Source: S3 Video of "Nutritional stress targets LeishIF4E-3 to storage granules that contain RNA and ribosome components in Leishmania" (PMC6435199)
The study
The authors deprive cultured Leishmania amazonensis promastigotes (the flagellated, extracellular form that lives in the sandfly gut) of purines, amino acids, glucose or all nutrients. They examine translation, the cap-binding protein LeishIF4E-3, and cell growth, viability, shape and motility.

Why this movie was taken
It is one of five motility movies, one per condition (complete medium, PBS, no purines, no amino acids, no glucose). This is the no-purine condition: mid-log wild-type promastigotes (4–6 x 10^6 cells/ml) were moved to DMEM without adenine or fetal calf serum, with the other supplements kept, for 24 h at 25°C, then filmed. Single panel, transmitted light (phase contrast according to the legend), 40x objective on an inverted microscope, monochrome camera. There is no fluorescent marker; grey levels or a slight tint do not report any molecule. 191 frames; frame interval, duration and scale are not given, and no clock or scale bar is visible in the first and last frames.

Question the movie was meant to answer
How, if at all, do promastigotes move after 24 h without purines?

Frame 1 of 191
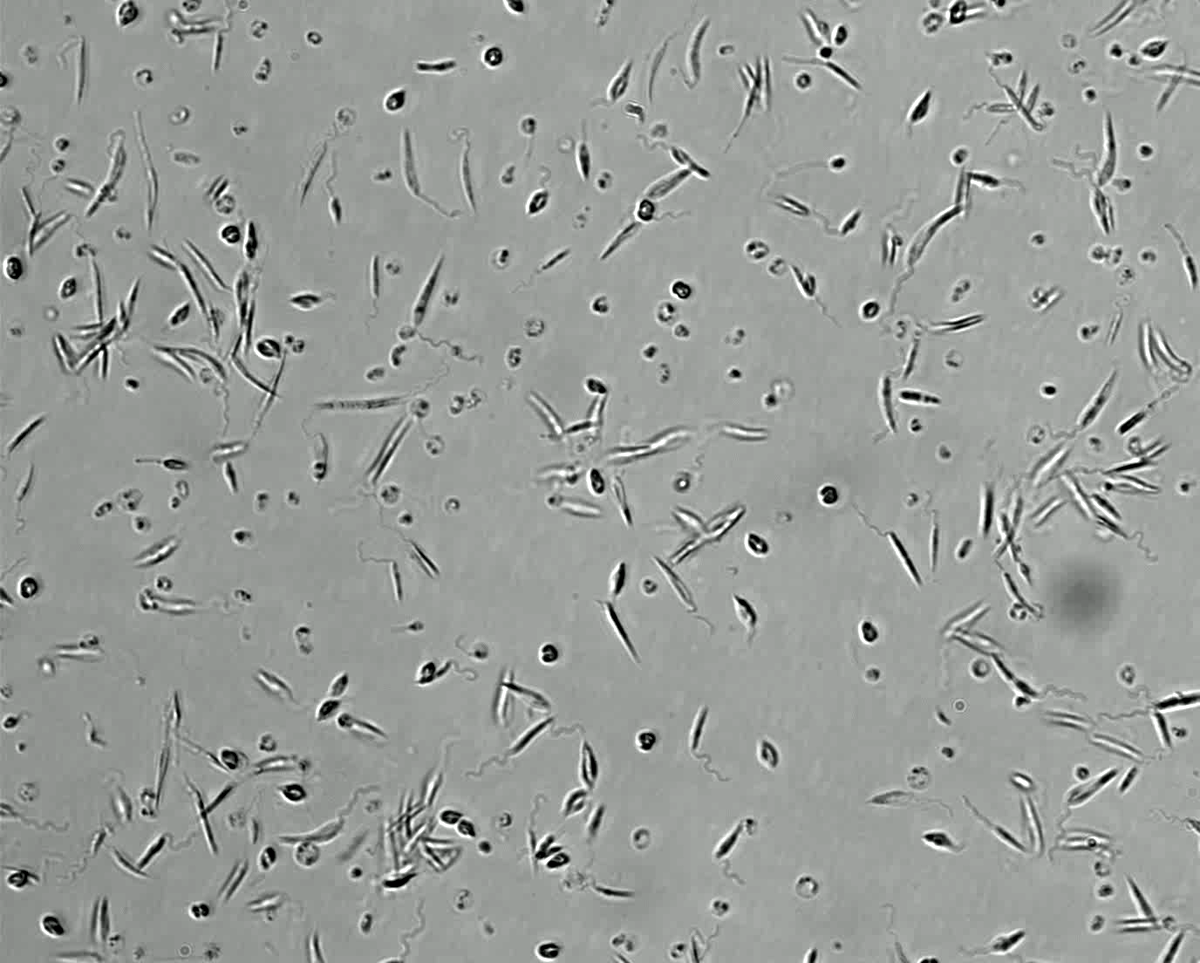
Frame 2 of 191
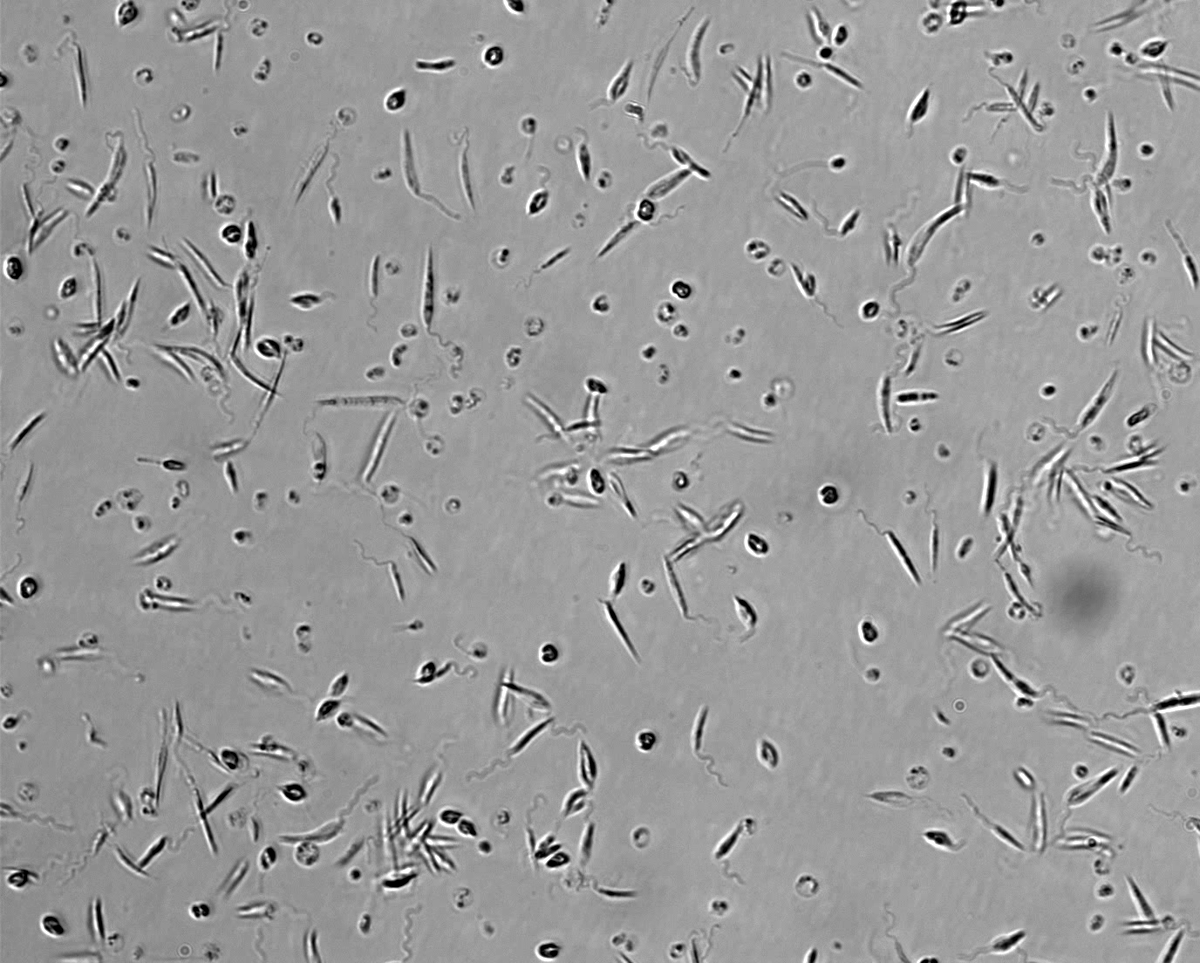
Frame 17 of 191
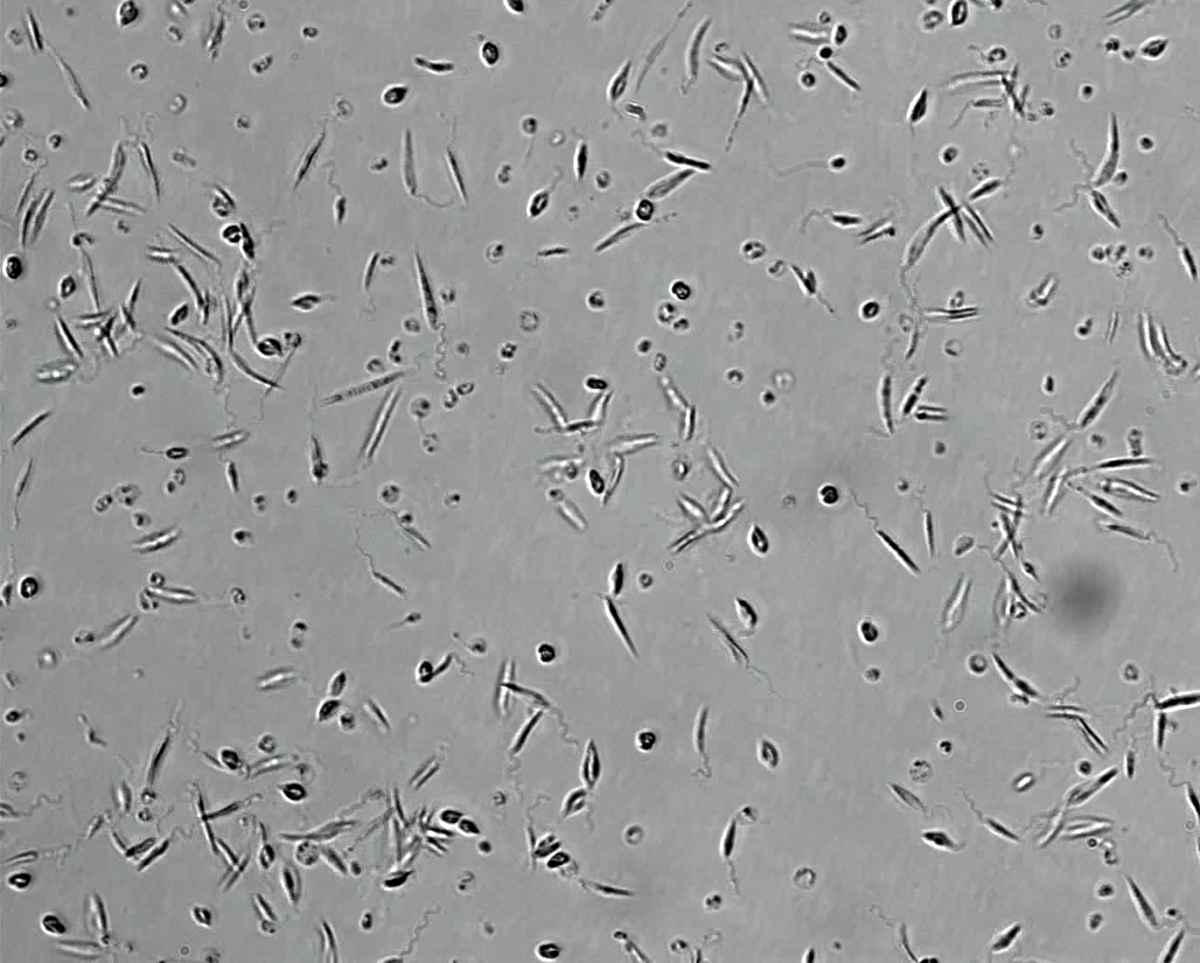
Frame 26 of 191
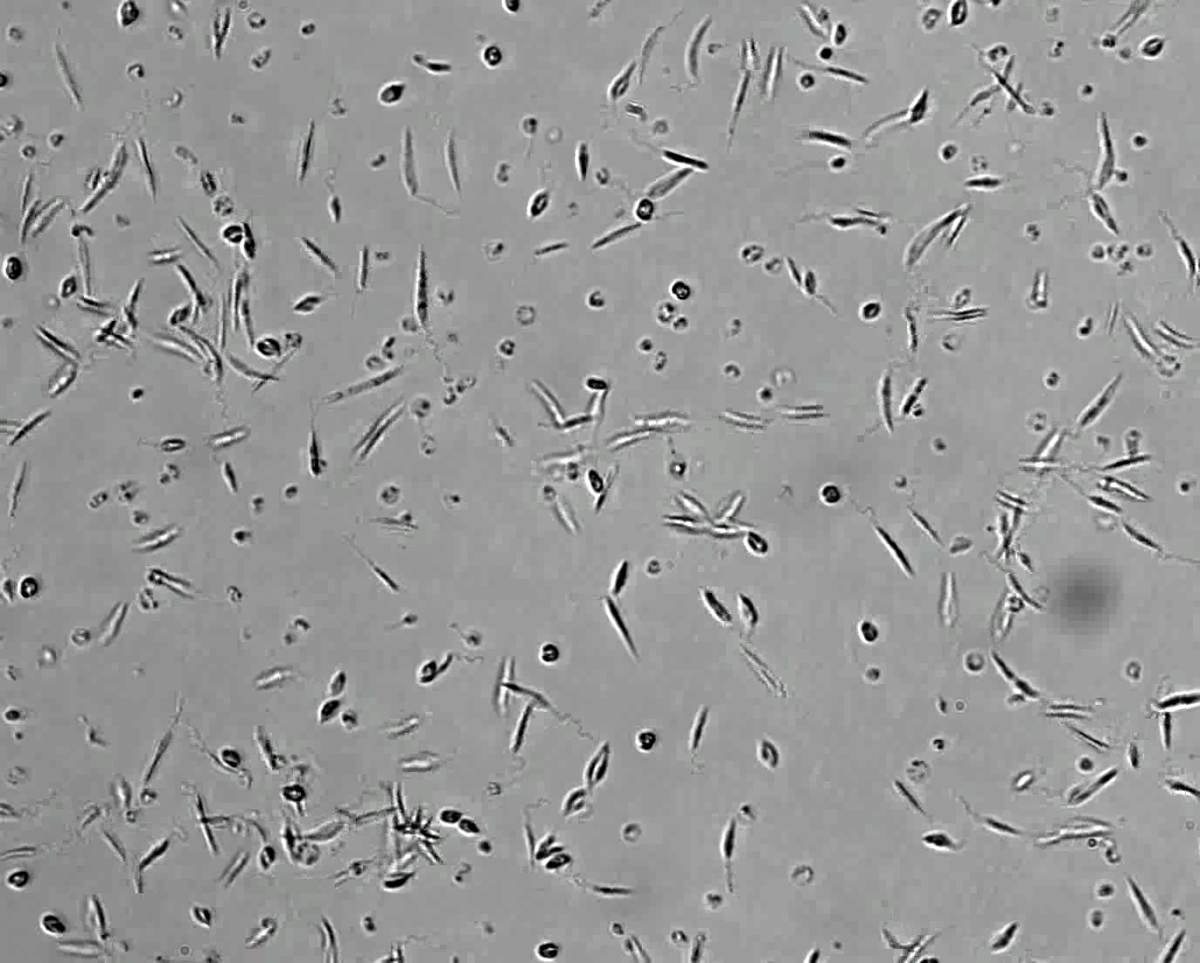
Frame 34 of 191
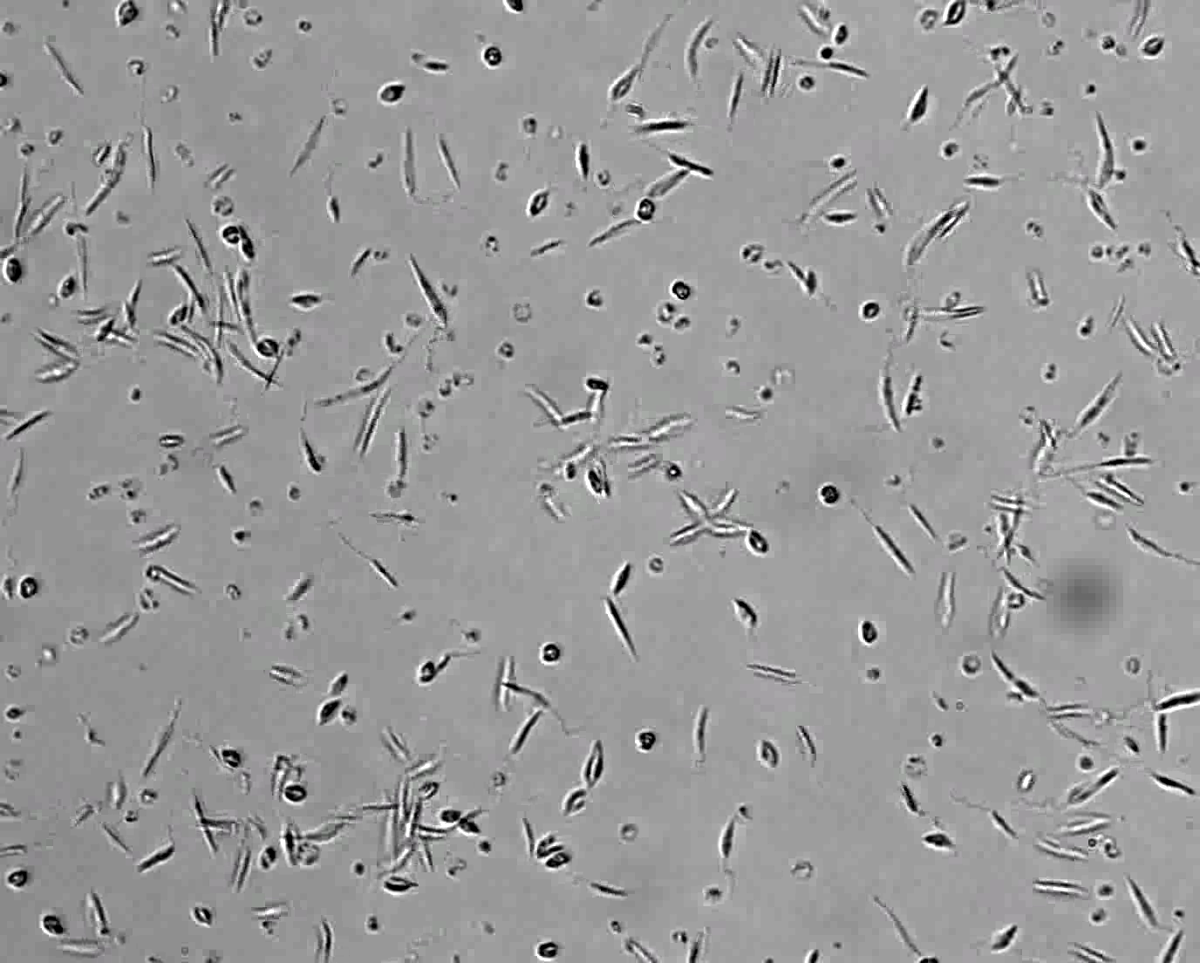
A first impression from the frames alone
Some 'beating in place' cells creep slowly and persistently, far slower than the free swimmers. The notes divide cells into swimmers and tethered beaters. Across the contact sheets at least three flagellated cells shift steadily by about one to two body lengths over the whole movie, while round bodies and the stout oval cell beside them hold position. That is roughly a hundredth of a body length per frame, against about 0.3 to 0.4 for runners. Two of them creep in the direction their flagellum points. The third moves mainly away from a flagellum that points down or left. This could be a third motility state: a weakly thrusting axoneme dragging an adhesive contact, or beats that nearly cancel. A motile fraction based on obvious runs would score these cells as immotile. Stationary neighbours argue against flow or stage drift.

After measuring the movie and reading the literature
Slow-creeping Leishmania are mostly carried by a current
Most beating Leishmania cells that seem to creep slowly across the field (18 of 24 tracked) go the same way as drifting lifeless round bodies, which points to a weak liquid current, although one long cell travels clearly further than the debris it passes.

The first reader saw beating cells shift by one or two body lengths while neighbours stayed still, and proposed a third motility state. The shifts are real: S1 moves (-93,-37) px, the dark cell (-34,-54) and the banded cell about (-25,-122), while the oval cell and a stuck round body move less than about 5 px. The image shifts by at most 0.6 px, so the stage did not move.

What fails is the control. The stationary neighbours behave as if attached to the glass. Most round bodies move: 86 of 122 exceed 0.1 px per frame, with common median (-0.17,-0.24) and polar order 0.83. Bodies beside the creepers go the same way (R1 -70,-34; R2 -71,-60). This meets the first reader's refuting condition in direction and roughly in size.

Of 24 slow elongate cells, 18 follow this common direction and 2 oppose it; for free round bodies it is 42 and 1 of 48. Speeds (p=0.95) and residuals (p=0.59) are alike, and no alignment with the body axis remains after flow subtraction (p=0.67). An injected-thrust control shows this test would see 0.3 px per frame in every cell, and usually 0.2, but would miss a creeping minority (27% power for a quarter of cells at 0.3). Real fast swimmers gave only 4 usable tracks and no significant alignment. PBS and no-amino-acid movies show their own shared drift; where drift is weak, slow elongate movers are few (1 of 7, 4 of 45). A slow current is the best explanation for most of the creep (about 80%). The shared motion is seen; the current is inferred.

Evidence against a pure current: the banded cell gains about 90 px, one body length, on round bodies it passes, and all four hand-followed cells have residuals toward the flagellum side, read by eye. Three of these are no larger than differences among round bodies. Elongate cells follow the flow slightly less tightly than round bodies, local flow does not predict each cell, S1 and R1 jitter separately, and seven slow cells in the glucose movie are axis-aligned (p=0.009). Weak swimming by a few cells is plausible and would be ordinary.

The source passages report only high motility, without tracking or drift correction; Fig 9 and S8 do not address it. PMC6615630 already subtracts bulk flow before measuring Leishmania and describes slow uncoordinated mutants; PMC8238501 lets convection settle. Displacement here should not be scored as motility before drift is removed.

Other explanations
1. Weak active thrust added to drift (slow swimming, near-cancelling beats, or dragging a contact). For: banded cell, and flagellum-side residuals in 4 of 4 hand-followed cells; axis-aligned slow movers in the glucose movie (n=7, p=0.009). Against: no population alignment, in a test able to see it if all cells crept at 0.2-0.3 px/frame. About 60% for one or a few cells; under 10% as a distinct third state.
2. Stirring by nearby swimmers rather than a bulk current. For: uneven velocities. Against: common direction, polar order 0.83. Probably adds scatter; about 8% as the main cause.
3. Stage or camera drift. Against: shift at most 0.6 px, stuck bodies still. Under 1%.
4. Tracking error. Three round bodies were mistracked; replaced by grid reading. Under 3% as the cause of the whole effect.

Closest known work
- PMC6615630 (nearest; opened at passages): L. mexicana motility screen. Subtracts 'drift due to bulk fluid flow in the sample', seen as mean population movement, and uses fixed cells as reference. Same: this confound; slow uncoordinated swimmers are described. Differs: those are mutants; no purine starvation. Left as new: essentially nothing beyond one unexplained banded cell.
- PMC8238501 (opened at passages): waits for convection to dissipate and discards diffusing tracks by MSD. Differs: 3D holography.
- PMC6333917 (opened at passages): Leishmania as hydrodynamic 'pullers' near boundaries; no creeping state in the passages read.
- PMC11520290 (opened; search words gave no match): Crithidia adhesion.
- PMC7595685 (not opened, abstract opening only): tip-to-base beat for swimming, base-to-tip for rotation.

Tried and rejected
- First tracking scripts failed or gave no output; rewritten in checks.
- Stage drift and repeated frames rejected.
- Separate slow-speed peak not found.
- Axis alignment: raw p=0.044, lost after flow subtraction, p=0.67. Injected control detects only widespread creep; real fast-swimmer control had 4 tracks, inconclusive.
- Local flow from five nearest round bodies: median cosine 0.88 but components uncorrelated.
- Three round-body tracks discarded after jumping onto spindles.
- Time-locked jitter between S1 and R1 not found.

